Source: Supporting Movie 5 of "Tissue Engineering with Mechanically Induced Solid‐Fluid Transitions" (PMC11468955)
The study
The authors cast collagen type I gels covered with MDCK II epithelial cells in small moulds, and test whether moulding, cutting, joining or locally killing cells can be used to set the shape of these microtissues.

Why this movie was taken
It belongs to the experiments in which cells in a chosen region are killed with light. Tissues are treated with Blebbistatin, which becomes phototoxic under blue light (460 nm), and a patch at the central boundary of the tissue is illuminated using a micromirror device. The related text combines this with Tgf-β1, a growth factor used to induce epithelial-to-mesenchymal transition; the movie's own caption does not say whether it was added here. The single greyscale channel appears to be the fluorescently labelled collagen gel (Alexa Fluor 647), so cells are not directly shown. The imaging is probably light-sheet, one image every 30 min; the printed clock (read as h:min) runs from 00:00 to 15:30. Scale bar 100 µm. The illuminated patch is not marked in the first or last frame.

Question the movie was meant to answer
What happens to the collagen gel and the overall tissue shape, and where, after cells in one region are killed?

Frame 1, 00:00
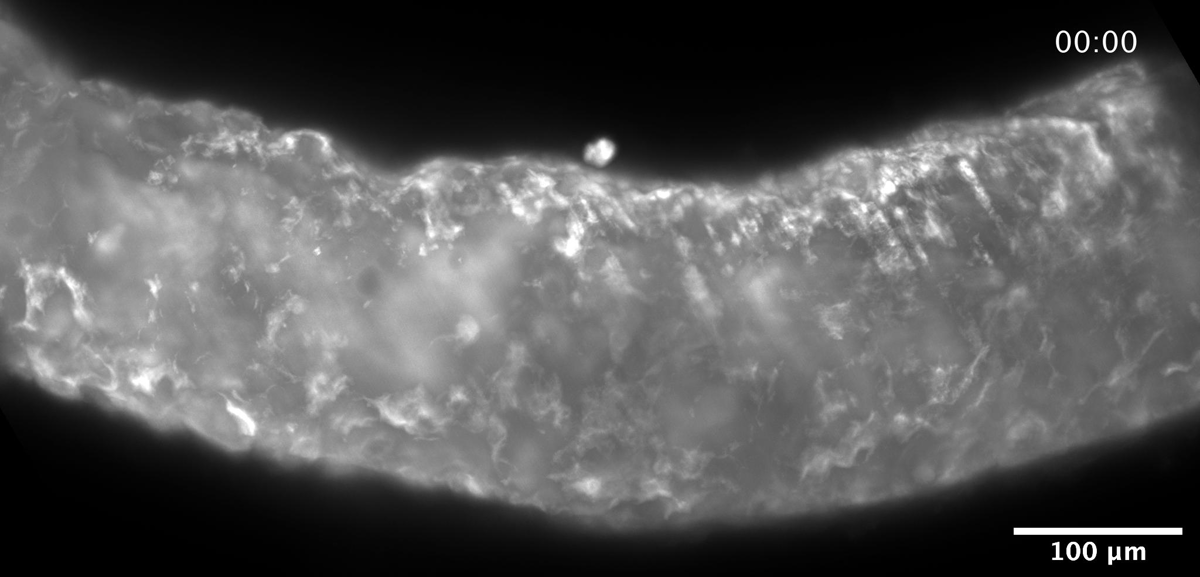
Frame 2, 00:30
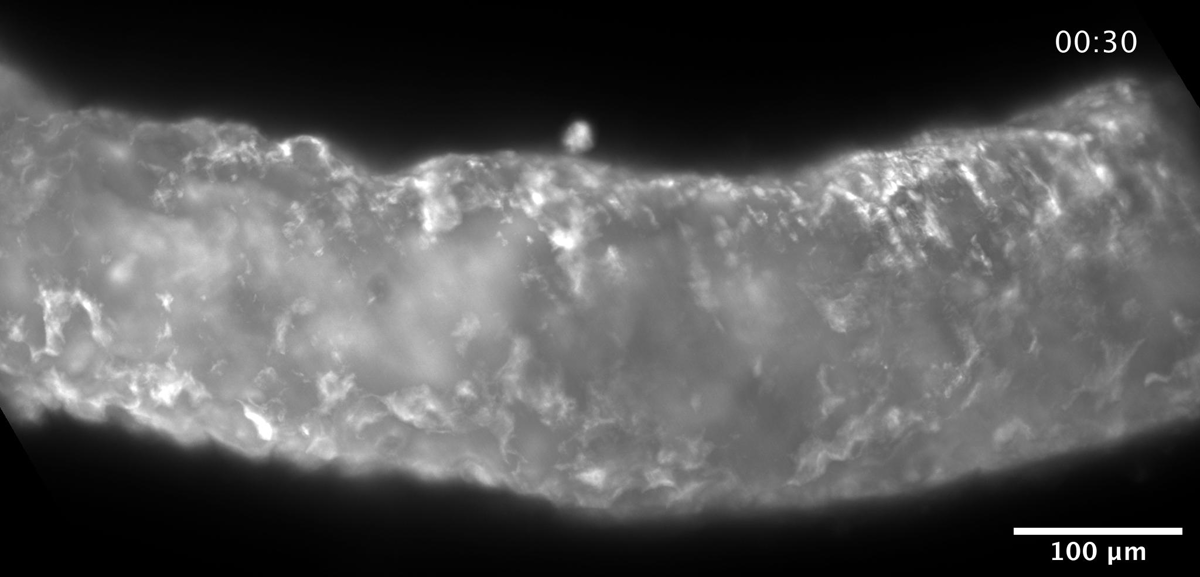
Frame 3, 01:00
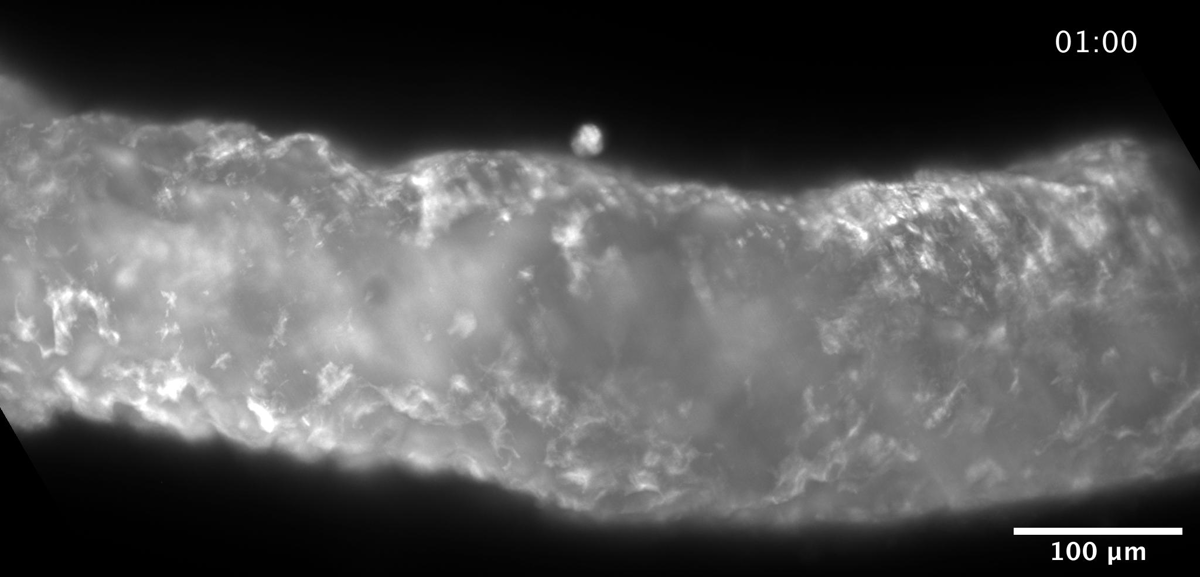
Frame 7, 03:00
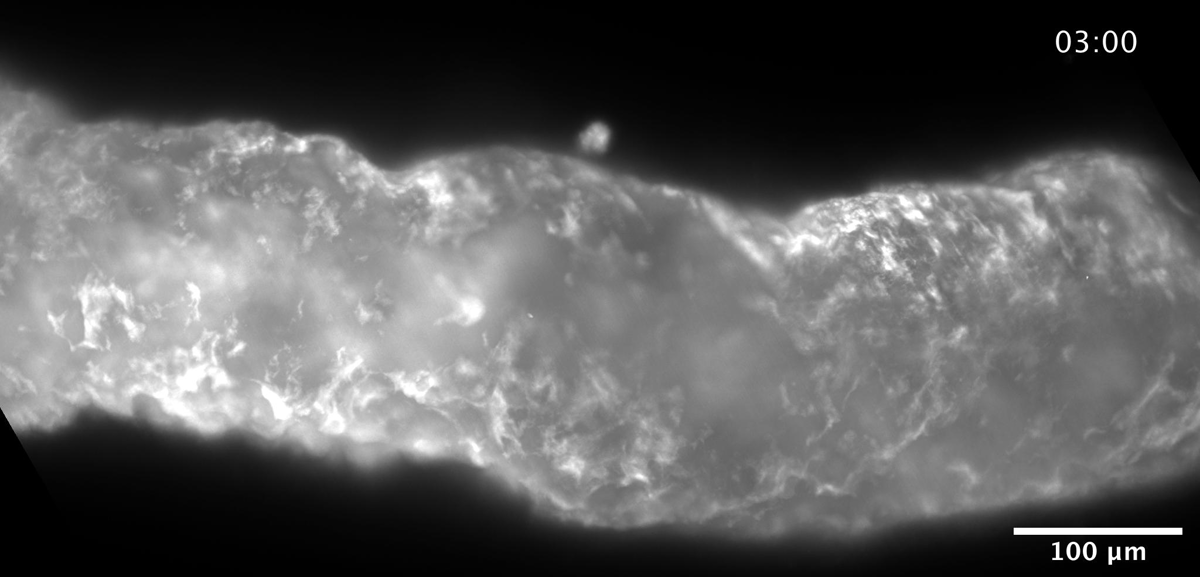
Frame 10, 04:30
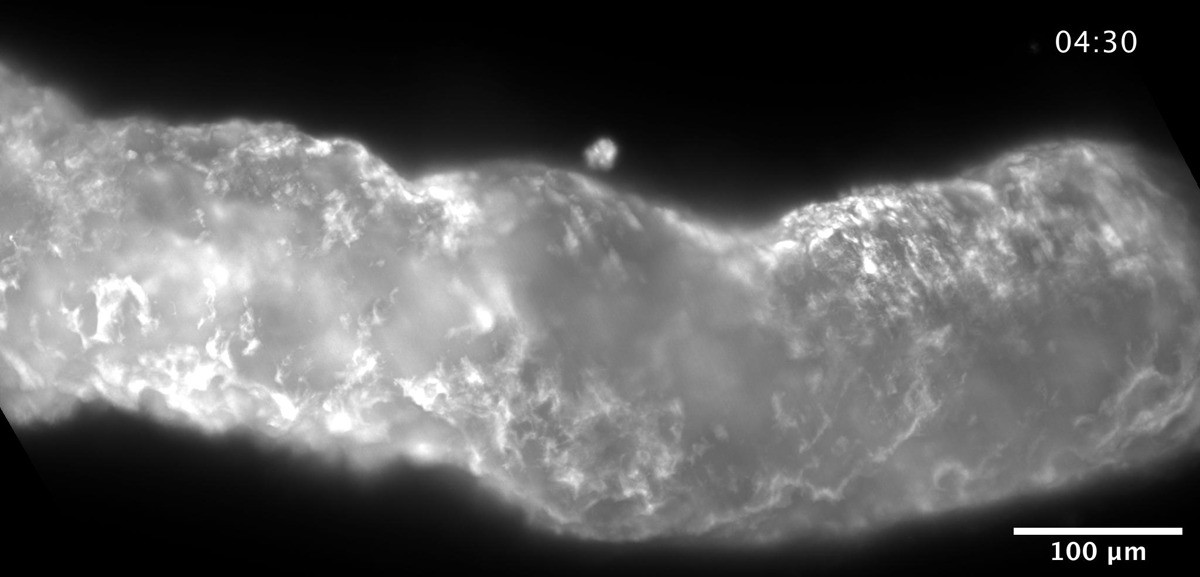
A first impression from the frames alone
The tissue bends both ways by shortening one side at a time, and neither side visibly lengthens again. Frames: the band straightens while its convex side shortens by about 10% (to about 02:00). It then folds back while the concave side shortens. From the earlier notes, the convex side keeps its length during the fold instead of being stretched back out, and curled strands under the hinge stay curled. Known: a passive bar bent about its mid-plane lengthens on its outer side. Inference: the neutral axis lies near the convex surface, and each bout of cell pull probably leaves compaction that is not undone. The tissue would then reverse curvature by a ratchet of losses, not by elastic recoil. In-plane area would fall, with matrix packed more densely or displaced in depth. The clipped right arm after 05:00 limits how well this can be measured.

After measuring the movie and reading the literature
Tissue strip shrinks, straightens, then folds
In one collagen strip with cells killed on one edge, nearly the whole strip shrank early and the edge with the presumed killed patch shrank late, so the strip first straightened and then folded, and the outer edge was stretched back slightly at the hinge during the fold.

A strip of collagen gel coated with epithelial cells was treated so that a patch of cells at one edge dies. The reader saw it straighten and then fold, and proposed that each edge shortens in turn and never lengthens again. Two decisive tests cannot be run here: there is no unlit collagen movie, and nothing was unloaded. Cause and permanence are therefore untested, and everything below is one strip.

The two phases are real. By tracked collagen landmarks the arms open about 15° in two hours, then close by 28° by 11:30. The convex edge shortens mostly before 02:00 (about 12-13%), the concave edge mostly afterwards (20-24% in total).

'One side at a time' does not hold. In the first two hours 26 of 29 windows shorten, and both arms lose length and width. What differs is the delay: the upper central region lags. It may even lengthen (2 of 6 top windows, only one clearly beyond its error), but one fit has it shortening slightly by 02:00.

'Neither side lengthens again' is too strong. Between 04:30 and 11:30, 2 of 6 windows along the outermost convex strip lengthen, by 6 and 8%, both under the hinge where bending predicts it; the other four do not change. The whole edge gains about 3% by tracked line and outline. Against this, direct matching is positive at only 2 of 4 patch sizes, counted from 02:00 the gain is between -1 and +2%, and the arms drift by up to 2%. I trust the location more than the size. Geometry agrees: the fold angle predicts 57 µm of edge difference, about 58 µm measured (inference).

A neutral axis near the convex surface describes the net change after 02:00, but it is shrinkage added to bending; after 04:30 the strain changes sign at about 60-70% depth. Tilt cannot explain the main shrinkage, since width falls too, but could bias 2-3%.

About four fifths of the convex loss stays, which fits a ratchet and equally fits stress that is still held. The source already infers plastic compaction of the core from cell removal (Fig. S3), and collagen plasticity is published. The source shows the fold and creases, not the opening: Fig. 4g starts at 1 h and Fig. 4f compares start with end. The nearest opened paper reports relaxation then contraction in cut microtissues. What is left is a modest transient in one sample; a collagen movie of an unlit treated strip would test its cause.

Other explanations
1. Ratchet of irreversible losses (about 15% in the strong 'one side at a time, never undone' form). For: about four fifths of the convex loss stays; plastic compaction of the core is inferred in the source and traction-driven collagen plasticity is published. Against: shrinkage is nearly everywhere at once and the hinge edge re-lengthens a little. Held elastic strain would look the same.

2. Tilt or twist out of the plane (about 10% as the main cause). For: sharpness falls 0.96 to 0.73 over frames 1-5 and recovers; direct and stepwise matching disagree. Against: width also falls 5-7%, both arms shrink alike, and 12% foreshortening needs about 28° of tilt (inference). It could produce or hide changes of 2-3%, which includes the re-lengthening of the whole convex edge.

3. Scale, drift or registration artefact (under 5%). Against: scale bar fixed, different regions strain differently in the same frames, angle and edge lengths agree. The shift at 05:00 clips the right arm; landmarks used lie left of about x = 1000.

4. Release of tension on the killed side opens the strip (about 30% as a contributor; compatible with the best explanation). For: 2 of 6 top windows lengthen early. Against: only one is clearly beyond its error, one fit reverses by frame 5, and shrinkage of the rest could open the strip alone.

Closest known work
Nearest: PMC4799373 (opened). Cut fibroblast microtissues relax after damage, then contract, then hold lower tension. Same order of events; differs in cell type, cutting instead of cell killing, and force instead of bending.

PMC11468955 (source, opened): folding toward the lit side, creases, plastic core; no opening phase or edge strains.

PMC5635002 (opened): collagen irreversibly remodelled by cell traction, residual strain rising with hold time; no bending.

PMC9911700 (opened): minute-scale light-triggered contraction of collagen microtissues returns to baseline without plastic deformation.

PMC8896258, PMC7500532 (titles and openings only). None of 7 searches returned straightening followed by folding after local cell killing; coverage is open titles and abstracts only.

Left as new: in one sample, a transient opening away from the wounded edge before the fold toward it, with its depth-resolved strains.

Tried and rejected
Binned polylines at mid-depth gave impossible local ratios (0.42, 1.37) from bin zigzag; replaced by local-regression lines and windowed fits. Dense optical flow ran out of time and was not used. Direct 10-to-24 matching depends on patch size, so outline length was added; its end-points still use tracks. The upper-hinge affine fit has 16 tracks. Windows at 25-50% depth in the hinge often had too few tracks. Movie S4 contour too noisy.

